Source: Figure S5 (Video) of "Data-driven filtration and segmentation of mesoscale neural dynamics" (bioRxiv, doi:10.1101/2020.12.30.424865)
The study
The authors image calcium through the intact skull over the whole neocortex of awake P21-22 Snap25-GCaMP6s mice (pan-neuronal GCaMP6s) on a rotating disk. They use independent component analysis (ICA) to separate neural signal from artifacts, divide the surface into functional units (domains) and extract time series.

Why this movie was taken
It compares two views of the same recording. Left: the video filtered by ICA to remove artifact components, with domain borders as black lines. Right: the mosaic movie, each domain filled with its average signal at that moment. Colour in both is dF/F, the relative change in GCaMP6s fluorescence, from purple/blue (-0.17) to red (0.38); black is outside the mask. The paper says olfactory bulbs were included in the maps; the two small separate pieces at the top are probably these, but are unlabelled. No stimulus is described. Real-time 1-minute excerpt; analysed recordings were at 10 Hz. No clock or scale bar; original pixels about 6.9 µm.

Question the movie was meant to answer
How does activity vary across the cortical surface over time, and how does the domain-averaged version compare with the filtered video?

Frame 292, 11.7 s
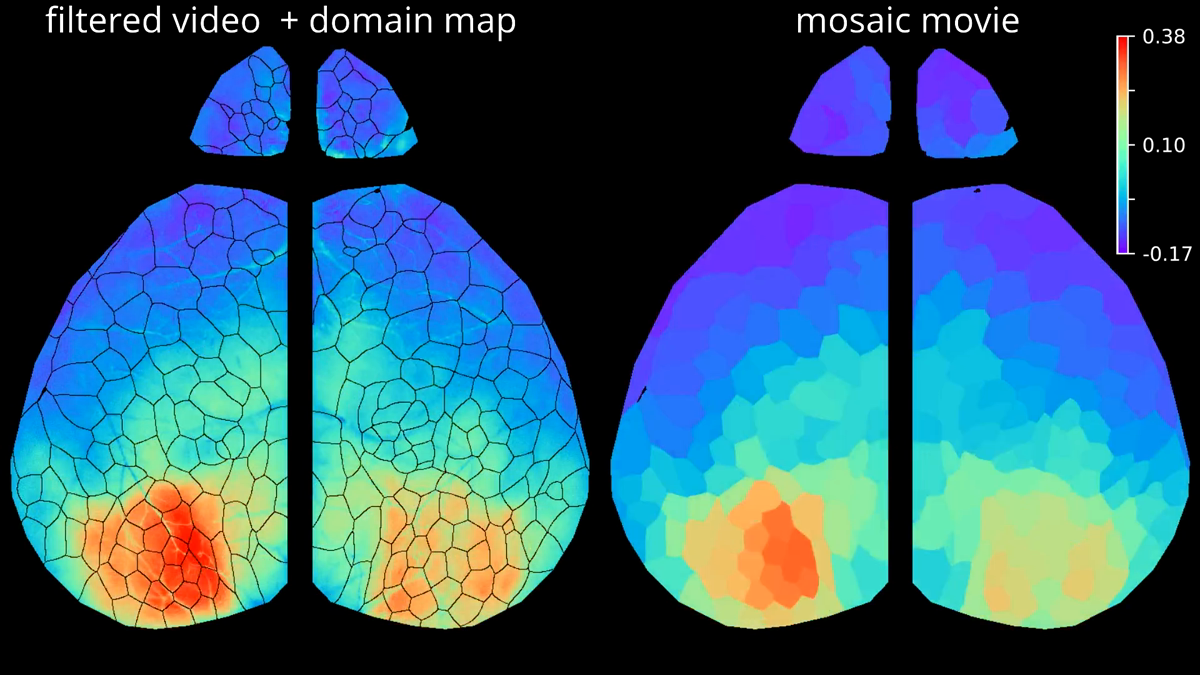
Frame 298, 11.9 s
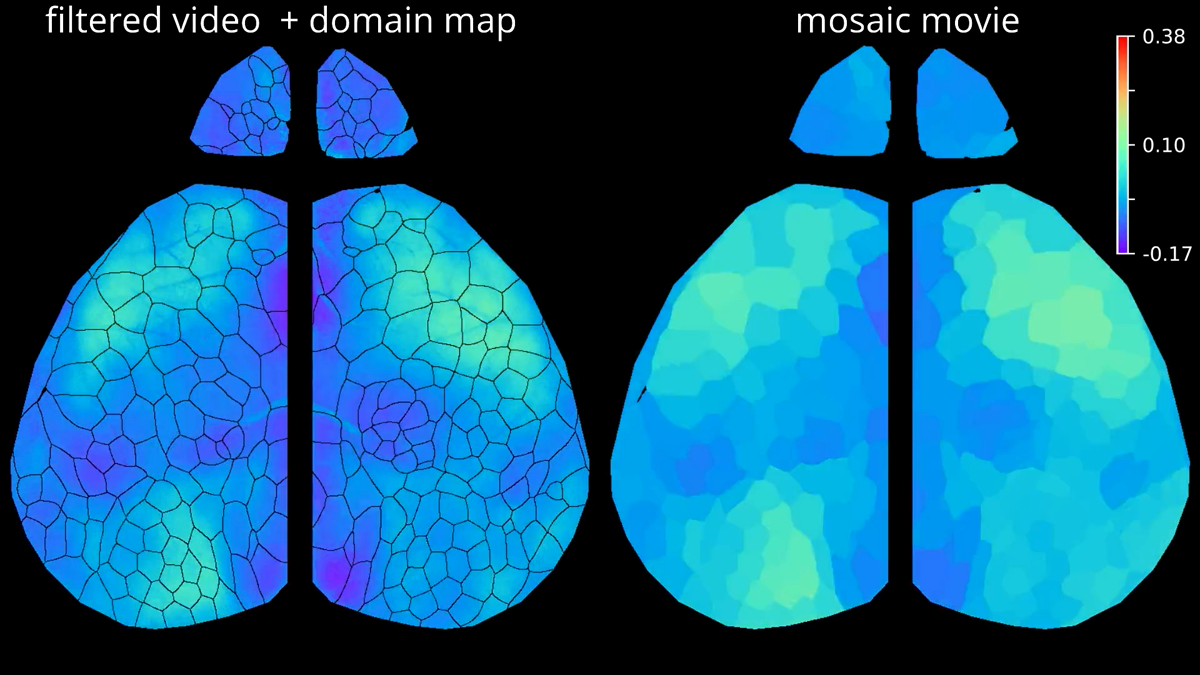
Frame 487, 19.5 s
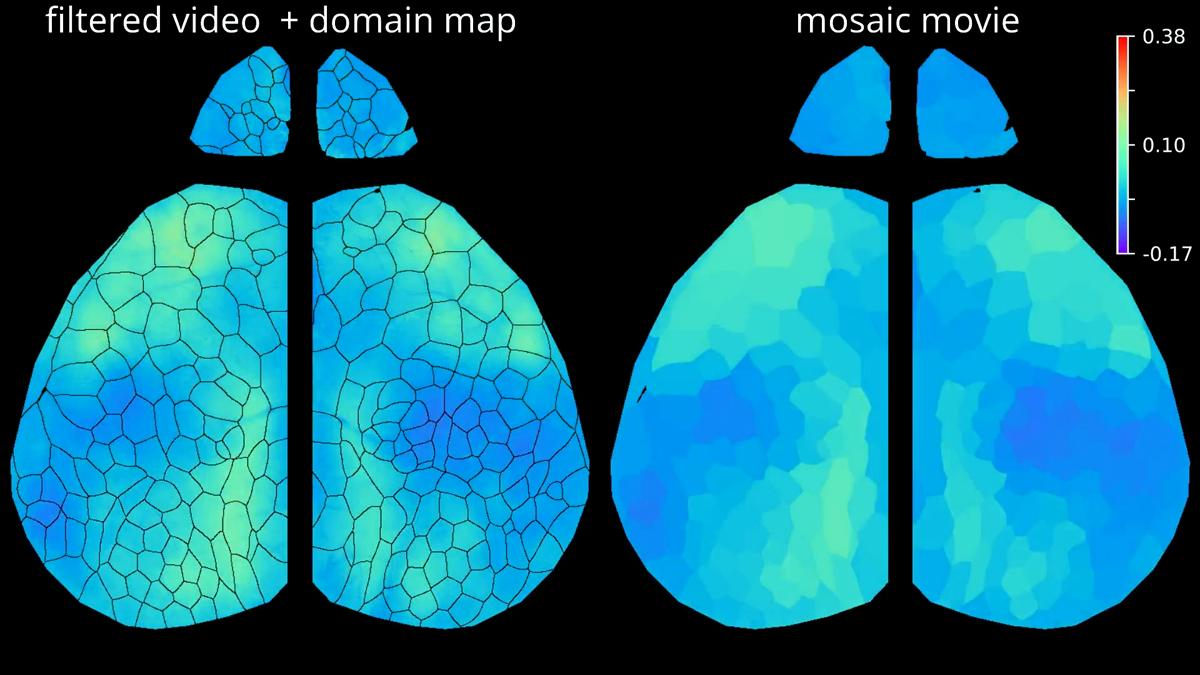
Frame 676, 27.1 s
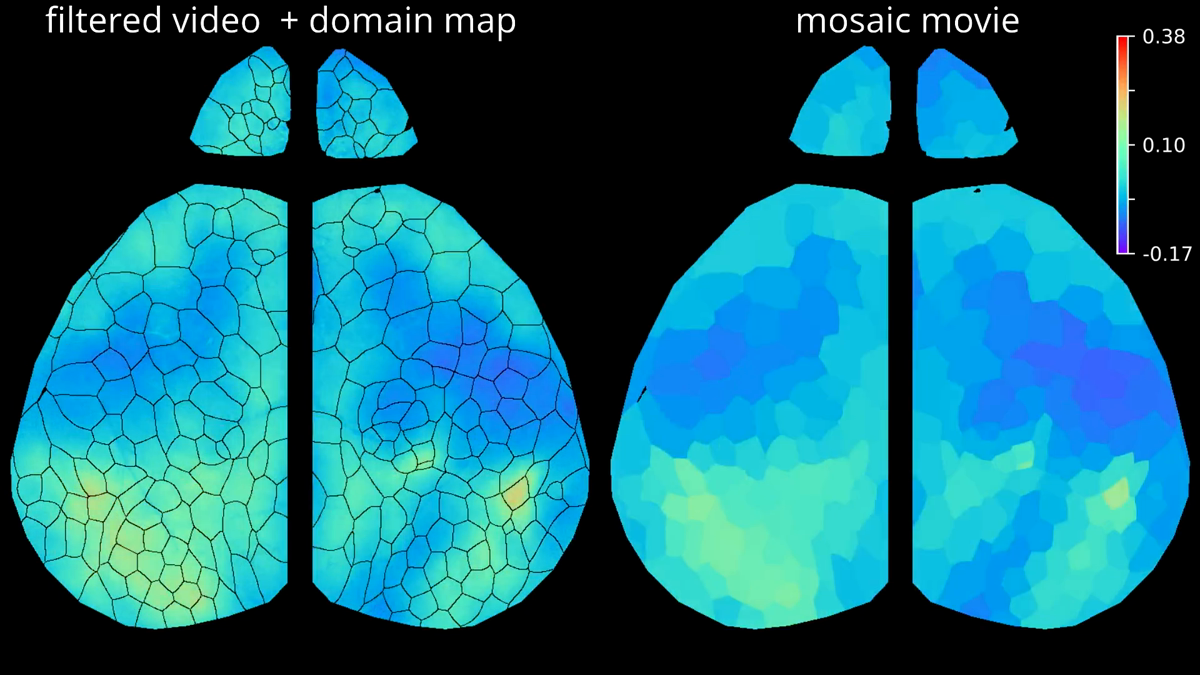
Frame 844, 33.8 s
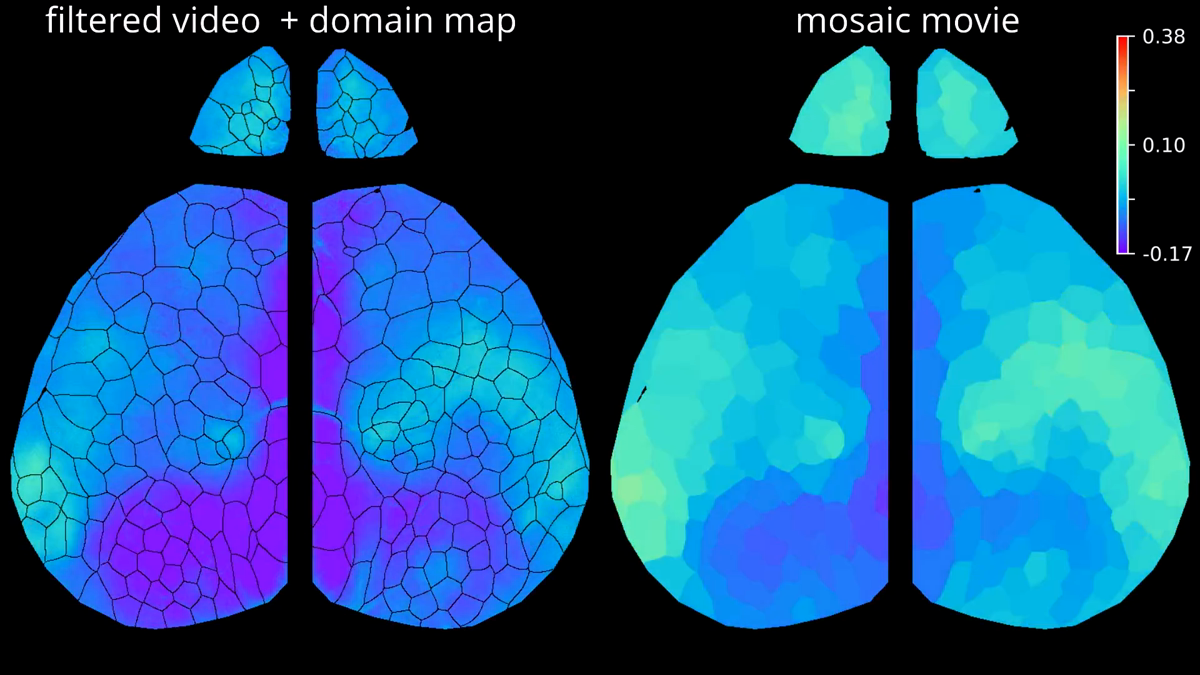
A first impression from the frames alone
A mirrored central module switches in both directions, active within quiet surroundings or quiet within active surroundings. Seen: compact mirrored discs are below their active surroundings at 18.8 s and again at 46.3 s, with similar, less isolated low patches at 53.1 s. Nearby patches become compact active foci at 37.7 and 60.0 s. The notes describe the active foci but not the quiet discs. Inference: a body-part representation may be gated separately from neighbouring sensorimotor cortex, perhaps suppressed when another body part moves, through local inhibition or selective thalamic drive. The exact overlap of active and quiet patches has not been measured here.

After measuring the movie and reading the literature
Mirrored limb-area patches join or miss surrounding activity
In an awake young mouse, a mirrored pair of patches in probable limb cortex sometimes lights up strongly and sometimes stays dimmer than brightening neighbours, but it almost never falls while its neighbours rise, so active silencing is not shown.

Cause comes first because it is untested: there is no movement record, limb map, absolute baseline or haemodynamic channel, and limb identity rests on position alone.

What is seen is a mirrored central patch with a partly separate time course. Of the three quiet examples, 18.8 s is clear, 46.3 s is a modest dip within a low medial zone and 53.1 s is ordinary. Both active examples hold. Active and quiet outlines share domains but only overlap in part, and quiet ones lie nearer the midline. Left and right act together beyond chance, although most mirrored cortical patches do.

Does the patch go silent, or do the neighbours rise? In the mosaic it sits at its usual level while the ring rises in 6 of 11 quiet peaks, and drops in 3. In the filtered view, where the fast whole-cortex signal is restored, strict sitting out is only 2 of 13; in 9 of 13 the patch rises but less than its ring. In Figure S4 outside its two long bouts it is 4 of 10 unfiltered and 3 of 7 filtered, with drops in 3 of each. So 'stays at rest' is too strong as a general claim. What survives is narrower: the patch falls while its ring rises in 0 of 11, 0 of 13, 1 of 10 and 0 of 7 readings. Suppression is therefore not shown, but inhibition hidden under a shared fall is not ruled out.

Active events are larger: the disc rises in 22 of 22 mosaic peaks, with the ring rising too in 16. Strictly isolated discs on both sides are rare, 1 quiet and 4 active frames. Contrast size is middling among cortical patches; only the share of sit-outs is unusual, at the 97th percentile of 128 controls, and that was one of seven measures on a preselected patch.

Processing centres every trace near zero, which makes two-way swings expected, yet it cannot draw a local disc: S4 shows the same contrast before and after filtering (r 0.997), and little in the artifact panel.

The paper names this territory somatosensory core, plots one trace rising then dipping and contains a quiet disc in its S5 still, without comment. Shimaoka et al. already show limb and barrel cortex diverging during running in adults. What remains is a small, unexplained description at P21 in two recordings. Graded separate recruitment: 0.6.

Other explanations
1. Active local suppression or thalamic gating. For: disc drops in 3 of 11 mosaic, 2 of 13 filtered, 3 of 10 S4 unfiltered and 3 of 7 S4 filtered quiet peaks; at 45.6 and 51.2 s (S4) it falls about 0.04-0.05 below its usual level. Against: opposite movement in only 1 of 41 event readings over four views (views overlap, so not independent). Inhibition masked by a shared fall cannot be excluded. 0.15.
2. Slow blood-volume effect contributing to troughs. For: no haemodynamic wavelength, post-bout undershoot in S4, vessel nearby. Against: artifact-panel contrast sd 0.0016 vs 0.041 in signal; many events are sub-second. 0.12 as main cause.
3. Processing: mean-referencing and removal of the slow global signal make all patches swing around zero. It does change the event classes (6 of 11 vs 2 of 13 sit-outs), but a global term cannot draw a local disc, and the S4 unfiltered discs match the filtered ones. 0.05 as whole cause.
4. Ordinary spatial fluctuation with nothing special about this patch. For: sd, extremes and L/R correlation are middling among controls. Against: sit-out share at 97th percentile, but this was one of seven measures compared and the patch was preselected. 0.08.

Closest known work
Nearest: PMC5883328 (passages read), Shimaoka et al. 2018, adult mice, voltage imaging: limb sensorimotor cortex depolarises with running and its filter is biphasic, while barrel cortex only hyperpolarises. Same: limb area can go a different way from barrel cortex. Differs: averaged against running; no mirrored single events. What is left as new: only single-event mirrored quiet discs at P21 in two recordings, with cause untested.
PMC7026117 (passages read), McGirr et al. 2020: spontaneous forelimb, hindlimb and whisker motifs; template correlations positive and negative with distinct positive peaks. Differs: voltage dye, mostly anaesthetised adults, negatives not studied.
PMC5328594 (passages read), Xiao et al. 2017: spontaneous wide-field motifs and thalamic spikes tied to cortical excitation/inhibition. Differs: no mirrored quiet patch.
PMC3400596 (title/abstract opening only): paw-evoked voltage maps in rat.

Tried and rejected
Symmetric two-state switch: one skewed hump. Identical footprints: partial overlap only. Chance L/R coincidence: rejected by circular shift, but controls are equally mirrored. Uniqueness in contrast size: rejected. My own first wording, that the disc usually stays at rest: weakened by the filtered view, 2 of 13. Vessel/artifact source: not supported. Repeated frames: none.

